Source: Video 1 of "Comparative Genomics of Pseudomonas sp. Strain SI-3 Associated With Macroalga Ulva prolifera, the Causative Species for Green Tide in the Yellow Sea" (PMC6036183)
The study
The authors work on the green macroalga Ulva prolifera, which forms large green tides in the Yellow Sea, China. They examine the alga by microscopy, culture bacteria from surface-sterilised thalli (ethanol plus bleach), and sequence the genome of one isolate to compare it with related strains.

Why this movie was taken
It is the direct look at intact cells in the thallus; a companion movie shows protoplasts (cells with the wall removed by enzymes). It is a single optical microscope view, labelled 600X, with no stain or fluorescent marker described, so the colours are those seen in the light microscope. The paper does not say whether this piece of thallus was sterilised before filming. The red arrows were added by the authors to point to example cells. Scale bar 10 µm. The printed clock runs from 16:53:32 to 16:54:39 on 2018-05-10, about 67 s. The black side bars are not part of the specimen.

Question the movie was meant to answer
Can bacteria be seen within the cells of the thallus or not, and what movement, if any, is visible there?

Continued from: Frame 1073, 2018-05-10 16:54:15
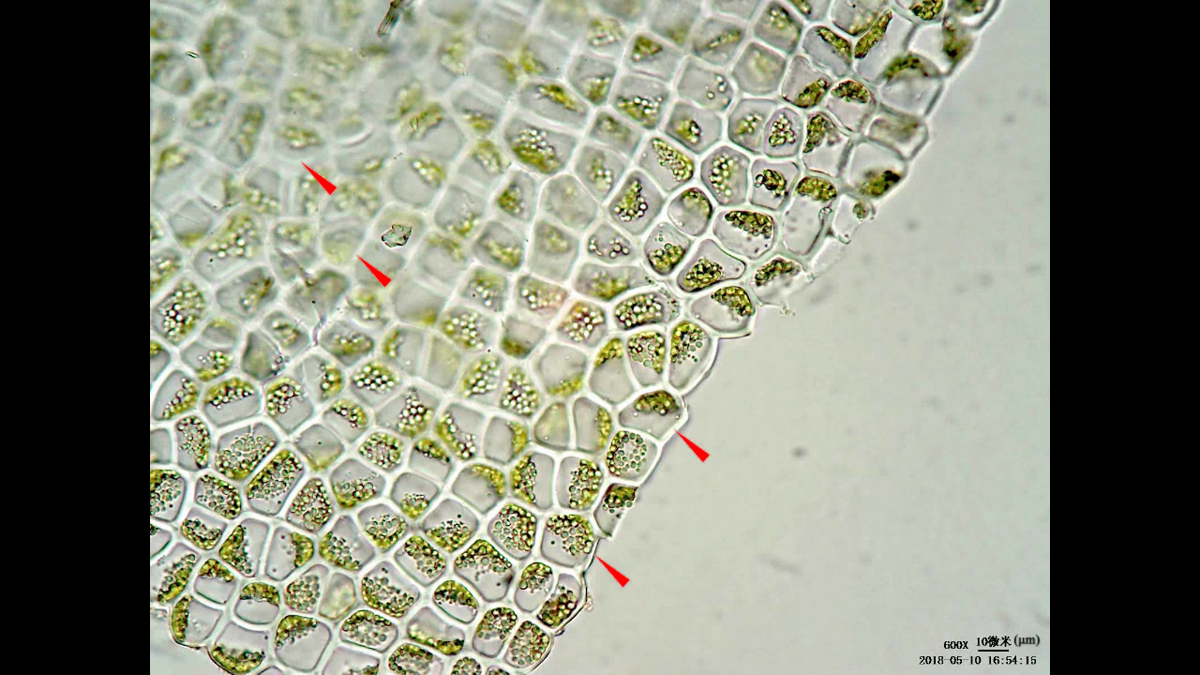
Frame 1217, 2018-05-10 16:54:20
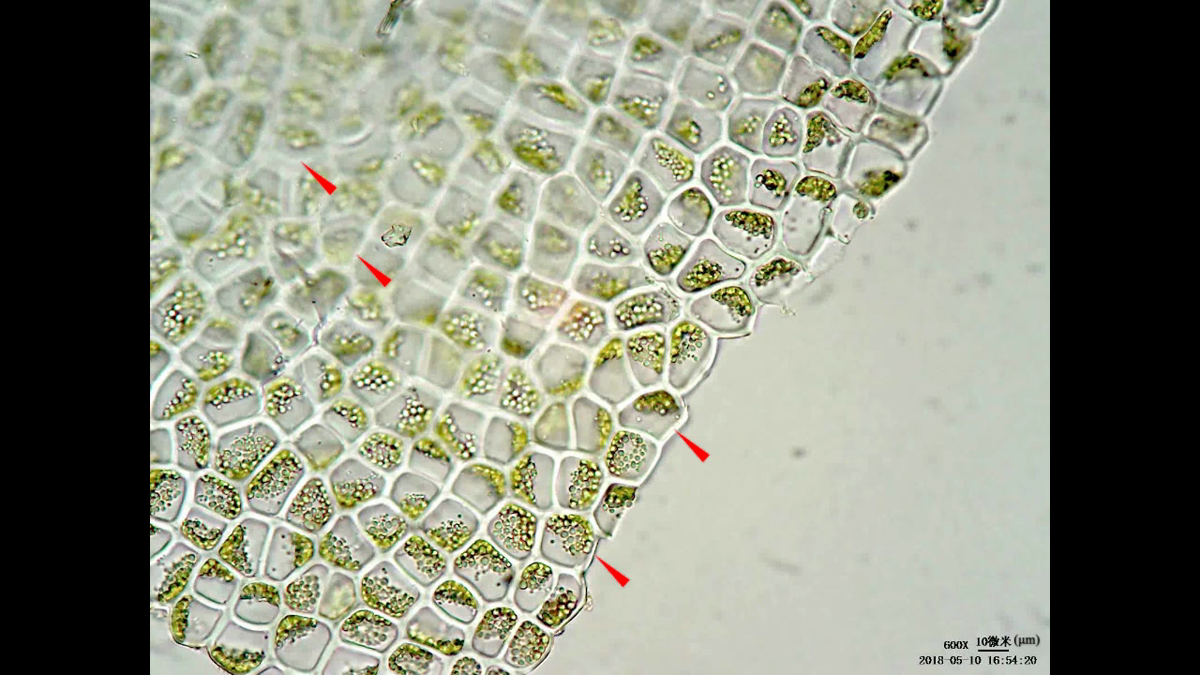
The cells again show no reorganisation: chloroplasts, walls and densely packed granule rafts keep their places through these five seconds, and focus drifts only slightly, so any motion is confined to individual small bodies.

In one closed, pale cell a few rows in from the margin, the larger refractile bodies hold their spacing and change only in brightness. They are probably reserves anchored in or on the cytoplasm. In the upper arrowed marginal cell, by contrast, the two loose specks keep moving: both wander by 1–2 µm and then come back close to where they began. Such return without steady progress is what a jostled body in a confined fluid does, and it is unlike a swimming run.

Near the margin, one cell carries granules spilling from its chloroplast edge, and these flicker in contrast without leaving the group, as crowded reserves probably would. The tiny specks beneath a neighbouring cell's chloroplast stay close to the same place. None of these bodies is identifiable as a bacterium.

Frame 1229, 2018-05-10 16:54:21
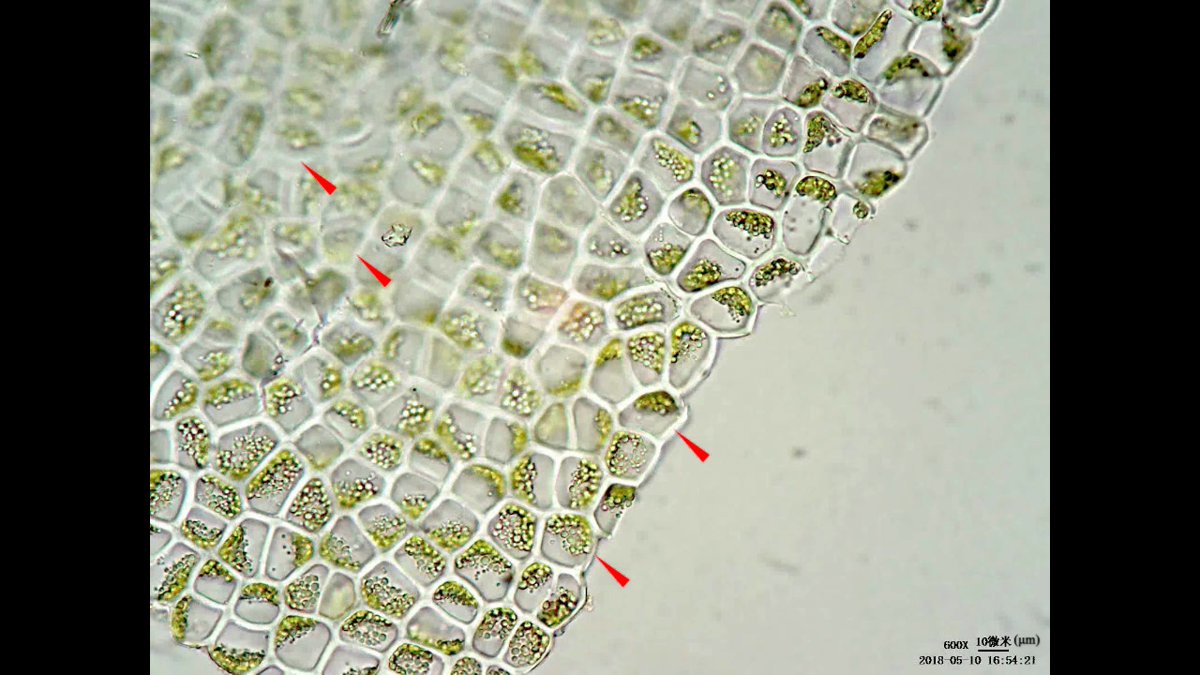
The cells show no visible rearrangement over this second. Chloroplasts stay on their walls and the granule rafts keep their packing, so the reserves still look crowded or anchored. A small focus step makes granules in many cells change together from rimmed discs to bright-centred bodies; this is not a cellular response.

The step tests the small bodies. In a closed interior cell with its chloroplast on one side, a few dark specks in the clear part become more distinct but keep roughly the same spacing. Focus therefore exposes bodies already there rather than new arrivals. In a pale cell nearby, a lone dark speck turns faint and bright almost in place. It is probably refractile rather than pigmented, a property that a bacterium, a lipid droplet or a starch granule could share.

A free 1 µm particle would wander only about 1 µm in this time, so weak jostling cannot be excluded. No swimming run can be followed.

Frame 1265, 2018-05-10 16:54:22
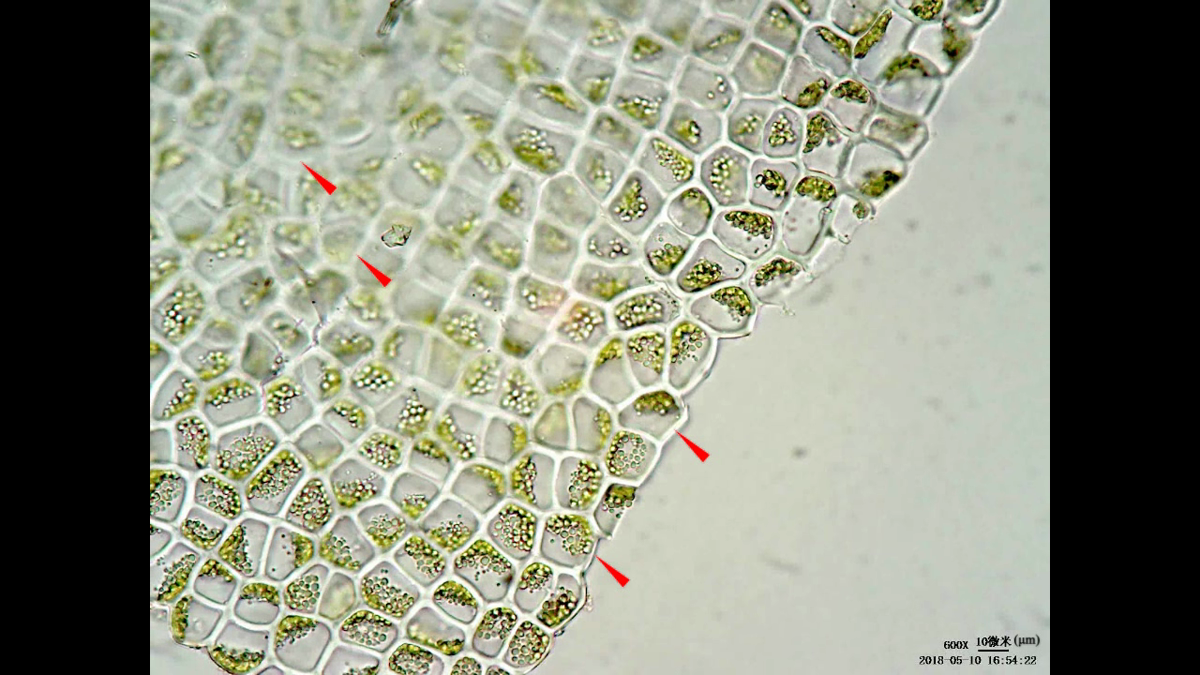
The cells show no visible reorganisation over this second. Chloroplasts and granule rafts keep their places, while another small focus step turns bright-centred granules back into rimmed discs in many cells together.

The new level separates the bodies at the chloroplast edge more clearly. In a closed marginal cell, what looked like a rough fringe resolves into small round bodies extending from the pigment into the clear part. They seem to grade from raft-sized granules to near speck size, so some of the specks may simply be small reserve granules lying in cytoplasm around the vacuole. This is a guess, because defocus also alters apparent size.

In two closed cells nearby, the dark specks fade or brighten nearly in place, as refractile bodies would when focus passes through them. Their shifts stay below the roughly 1 µm expected of a free particle, too short a test to separate tethering from weak jostling. None makes a followable swimming run, and bacteria remain unidentified.

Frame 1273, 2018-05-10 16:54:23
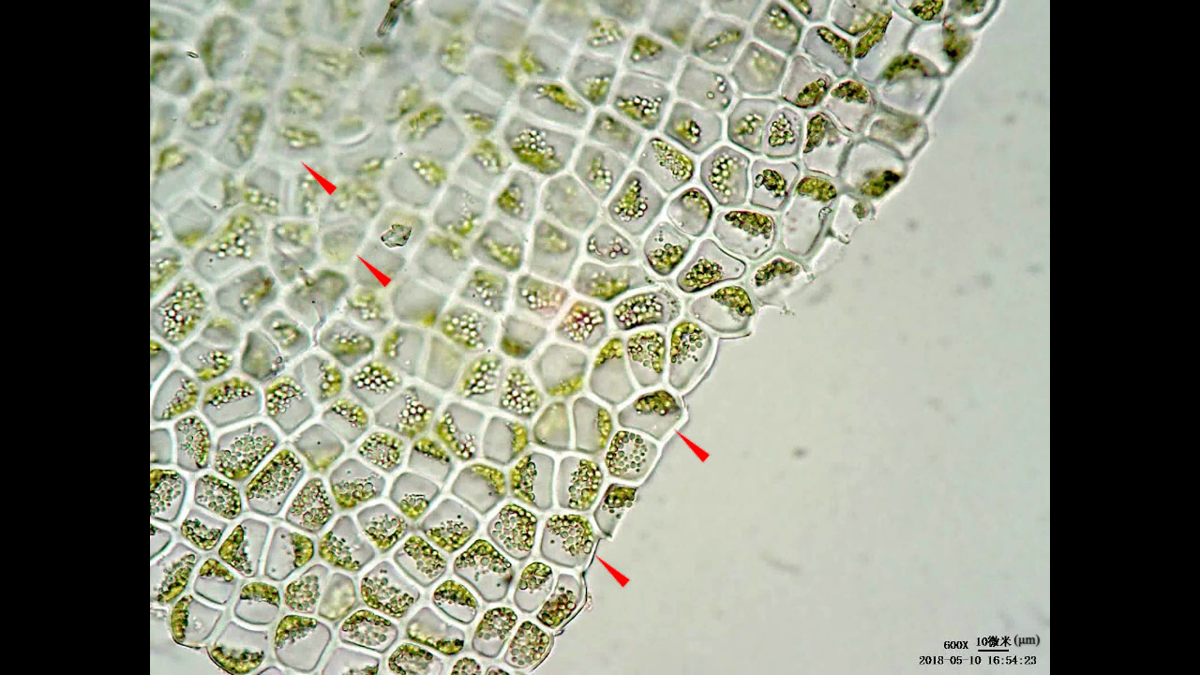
The cells show no visible rearrangement over this step, about a third of a second: chloroplasts keep to their walls and granule rafts keep their packing. Focus moves a little further, so granules sharpen or change rim contrast together in many cells, with no sign that the cells gain or use reserves.

The lower arrowed marginal cell shows two kinds of body side by side. Granules of several sizes extend from its chloroplast into the clear part, while a separate dark speck near the opposite side stays in place to within a few tenths of a micrometre. A free 1 µm particle would wander well under a micrometre in so short a time, so this step alone says little, but the speck has kept the same place while the loose specks in the upper arrowed marginal cell wandered, so it is probably held.

In a closed cell farther in, a speck beside the curved chloroplast darkens almost where a faint trace lay before, so focus probably revealed it. Neither speck swims, and neither can be told apart from a small reserve granule.

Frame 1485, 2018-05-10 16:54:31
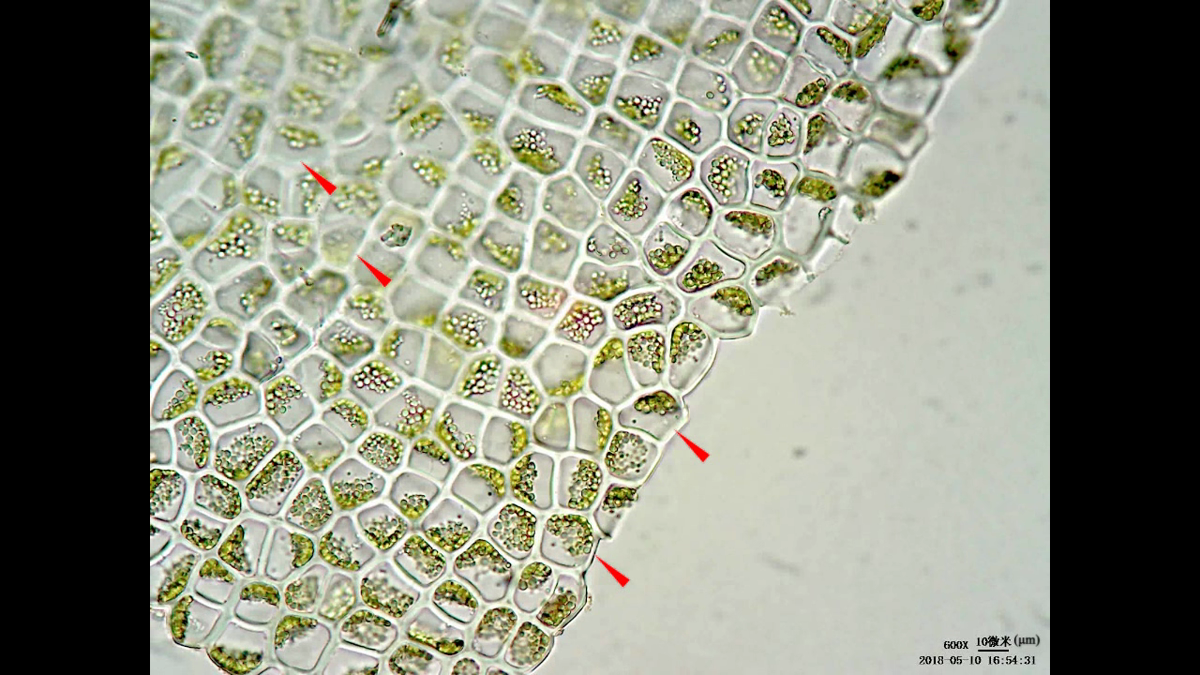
The cells show no visible reorganisation over these eight seconds: walls, chloroplasts and most granule rafts keep their places. A small focus shift near the start accounts for the change across the sheet. In the marginal cell just below the upper arrowed one, crowded granules become a greyish mass with dark spots, reversing the earlier change. Those spots are therefore likely optical images of granules, not bodies appearing or multiplying.

With focus then nearly steady, the upper arrowed marginal cell gives the clearest motion so far. A bright speck works its way about 4.5 µm across the clear part in seven seconds, and a dark one that came into view near the chloroplast wanders more than 2 µm. Their paths turn, neither covers more than about 1.6 µm in any one second, and a free 1 µm particle in water would typically wander about 4 µm, so Brownian motion suffices.

The dark speck near the curved chloroplast of a closed interior cell moves less than 0.2 µm in the same time, so it is held in cytoplasm or against a wall. None swims, and any could be a small granule or a non-motile bacterium, so the movie still does not identify bacteria inside cells.

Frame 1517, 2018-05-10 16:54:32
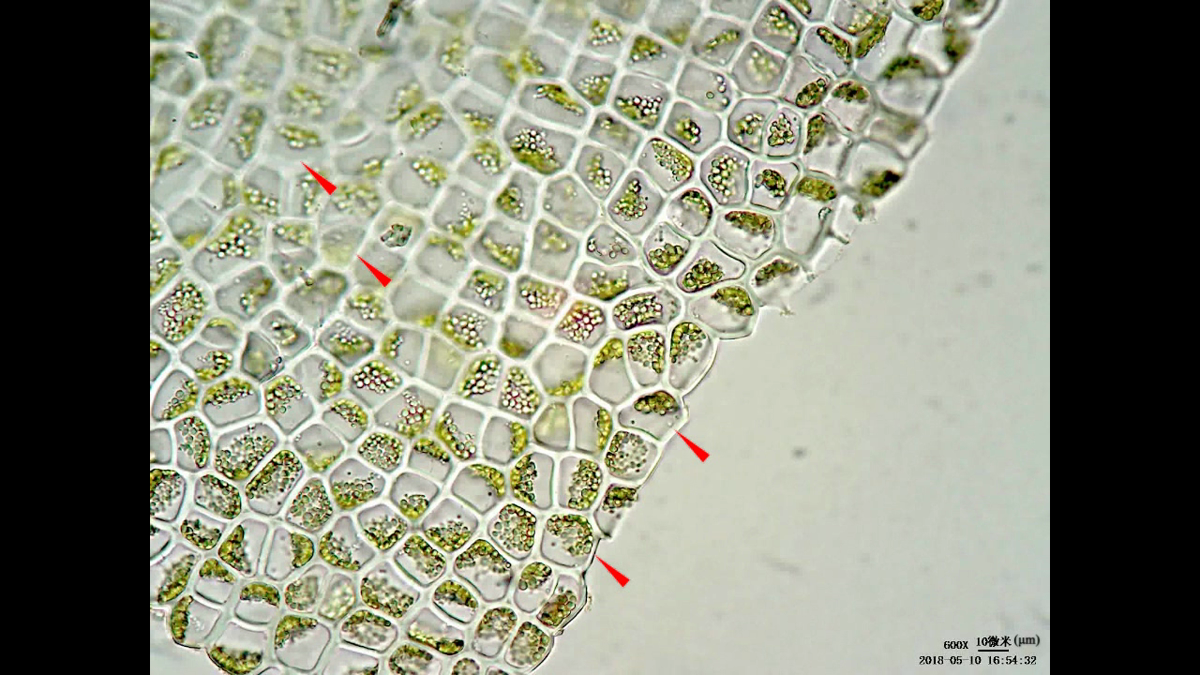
The cells show no visible reorganisation over this second. Chloroplasts, walls and granule rafts hold their places, and granule contrast barely changes, so focus is nearly steady and small bodies can be compared fairly.

The dark speck beside the curved chloroplast moves less than 0.1 µm, and the fainter lone speck in a pale closed cell a few rows further in stays within about 0.3 µm. In the same second, a bright speck in the upper arrowed marginal cell shifts about 1.5 µm and a dark one about 0.5 µm. The comparison matters: loose bodies do reveal themselves in so short a time, so the first two are probably held in the thin cytoplasm or against a wall.

Fainter bodies beside nearby granule rafts vary slightly in contrast, no more than flicker. None of these bodies makes a directed run, and the movie still cannot separate a bacterium that is not swimming from a small reserve granule.

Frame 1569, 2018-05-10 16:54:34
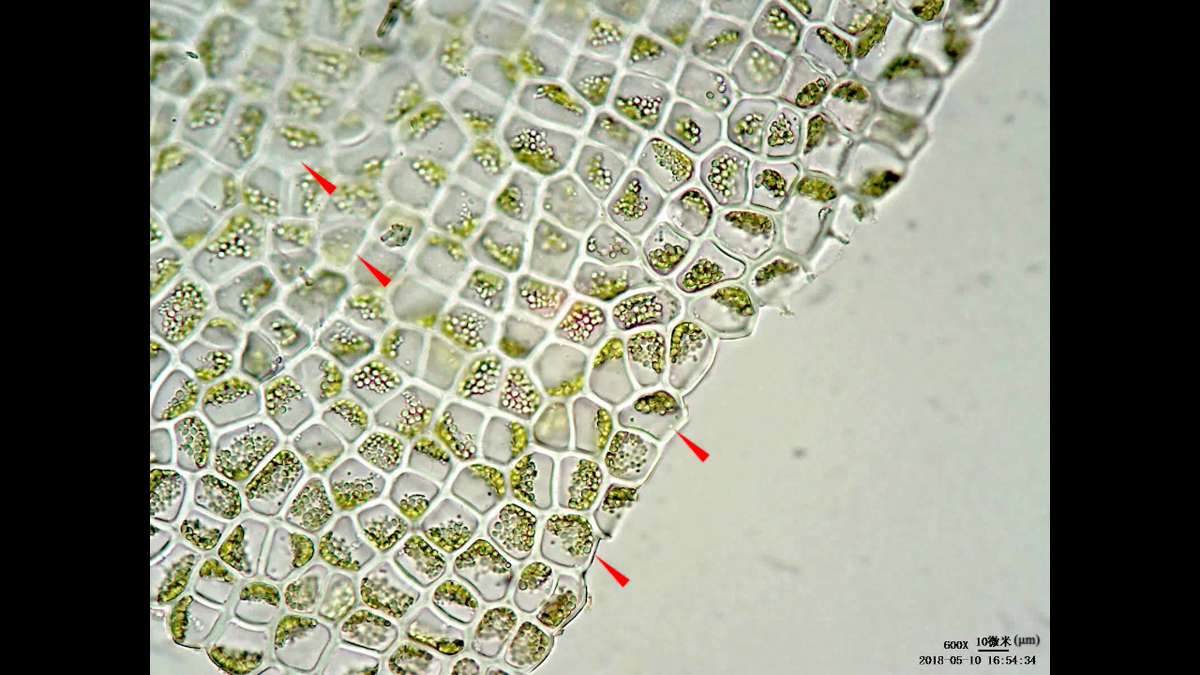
The cells show no visible reorganisation over these two seconds: chloroplasts keep to their walls and granule rafts keep their packing. Many granules shift together toward crisper-rimmed discs, which a slight focus change explains better than any change in the reserves.

The dark speck beside the curved chloroplast still stays within about 0.2 µm, where a free 1 µm particle in water would typically wander nearly 2 µm, so it is still held. The lone speck in the pale cell further in grows fainter almost in place, more likely leaving focus than moving away. In the upper arrowed marginal cell, a bright and a dark speck each shift by nearly 1 µm, continuing their loose wandering in the clear part. I cannot follow a swimming run or identify a bacterium.

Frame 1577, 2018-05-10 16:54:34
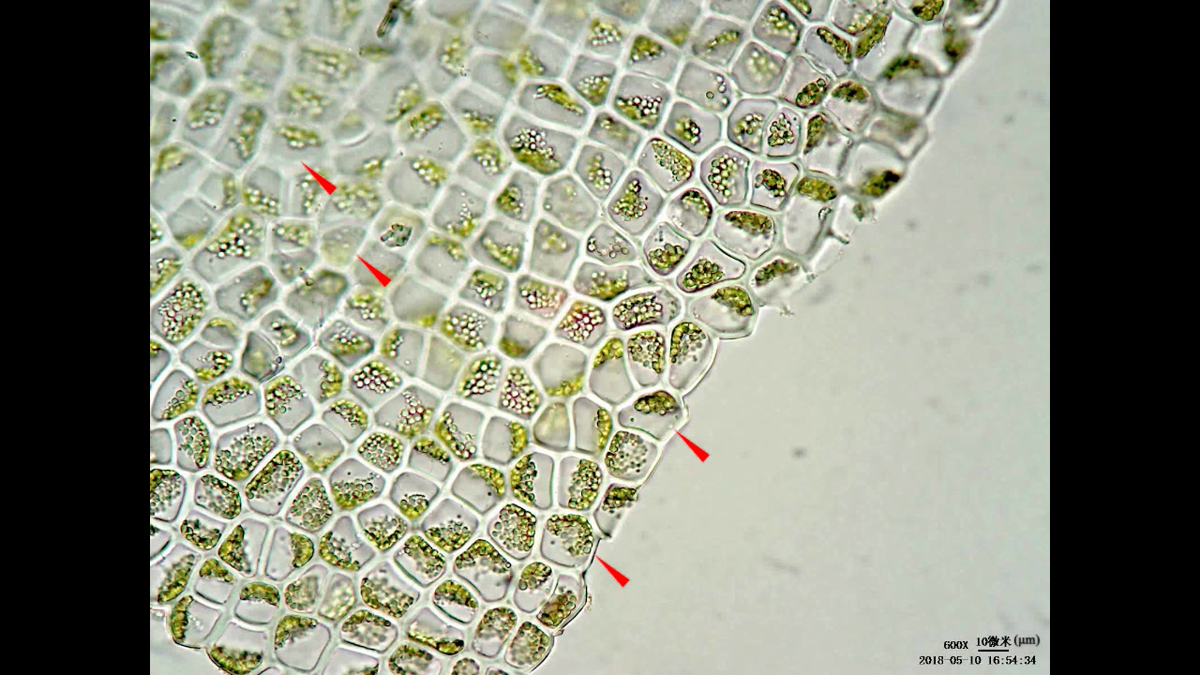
The cells show no visible change within this single clock second: walls, chloroplasts and granule rafts keep their places, and granule contrast is essentially the same, so focus is steady. The specks beside the chloroplasts, including the one by the curved chloroplast, also stay put. The interval is under a second, though, so even a free 1 µm particle might move too little to notice, and this stillness adds almost nothing to the case that they are held.

In the medium beyond the torn edge, the faint marks keep their positions and only the background flickers slightly, so there is no sign of bacteria swimming outside or of contents leaking from opened marginal cells. Contrast changes this faint inside the cells should likewise not be read as movement. Whether any speck is a bacterium remains open.

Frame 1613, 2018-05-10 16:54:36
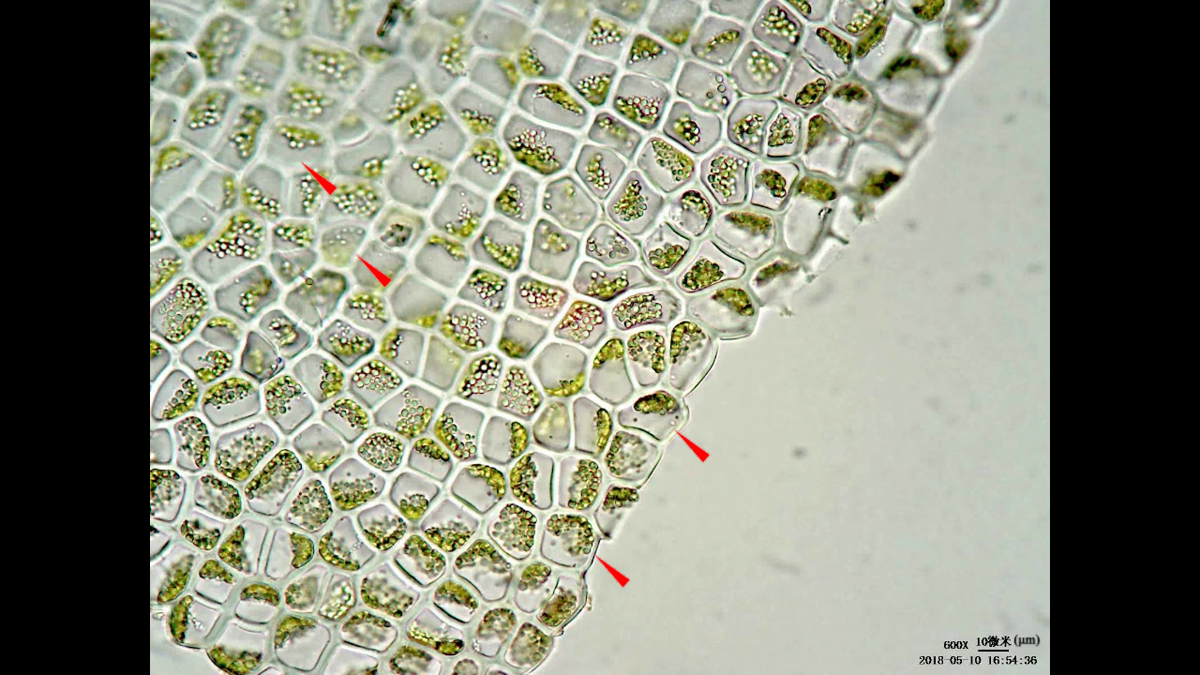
The cells keep their organisation over these two seconds: chloroplasts stay against the same walls and granule rafts keep their neighbours. Focus moves back toward the interior cells early in the interval and then nearly settles, so interior chloroplasts and reserve granules sharpen while several marginal cells blur. The marginal cell just below the upper arrowed one turns from distinct granules into a greyish mass with dark spots, again showing that this appearance depends on depth rather than on a change in the cell.

Near the lower arrowed interior cell, a round body of about 2 µm sharpens while the contents beneath it stay blurred. It is probably the one noted earlier; if so, it is likely an attached epiphyte or debris on the thallus surface rather than a resident of the cell.

In the upper arrowed marginal cell, a dark and a bright speck each shift by nearly 1 µm once focus settles, about what a loose body would do by Brownian motion. Neither makes a directed run, and bacterial identity remains open.

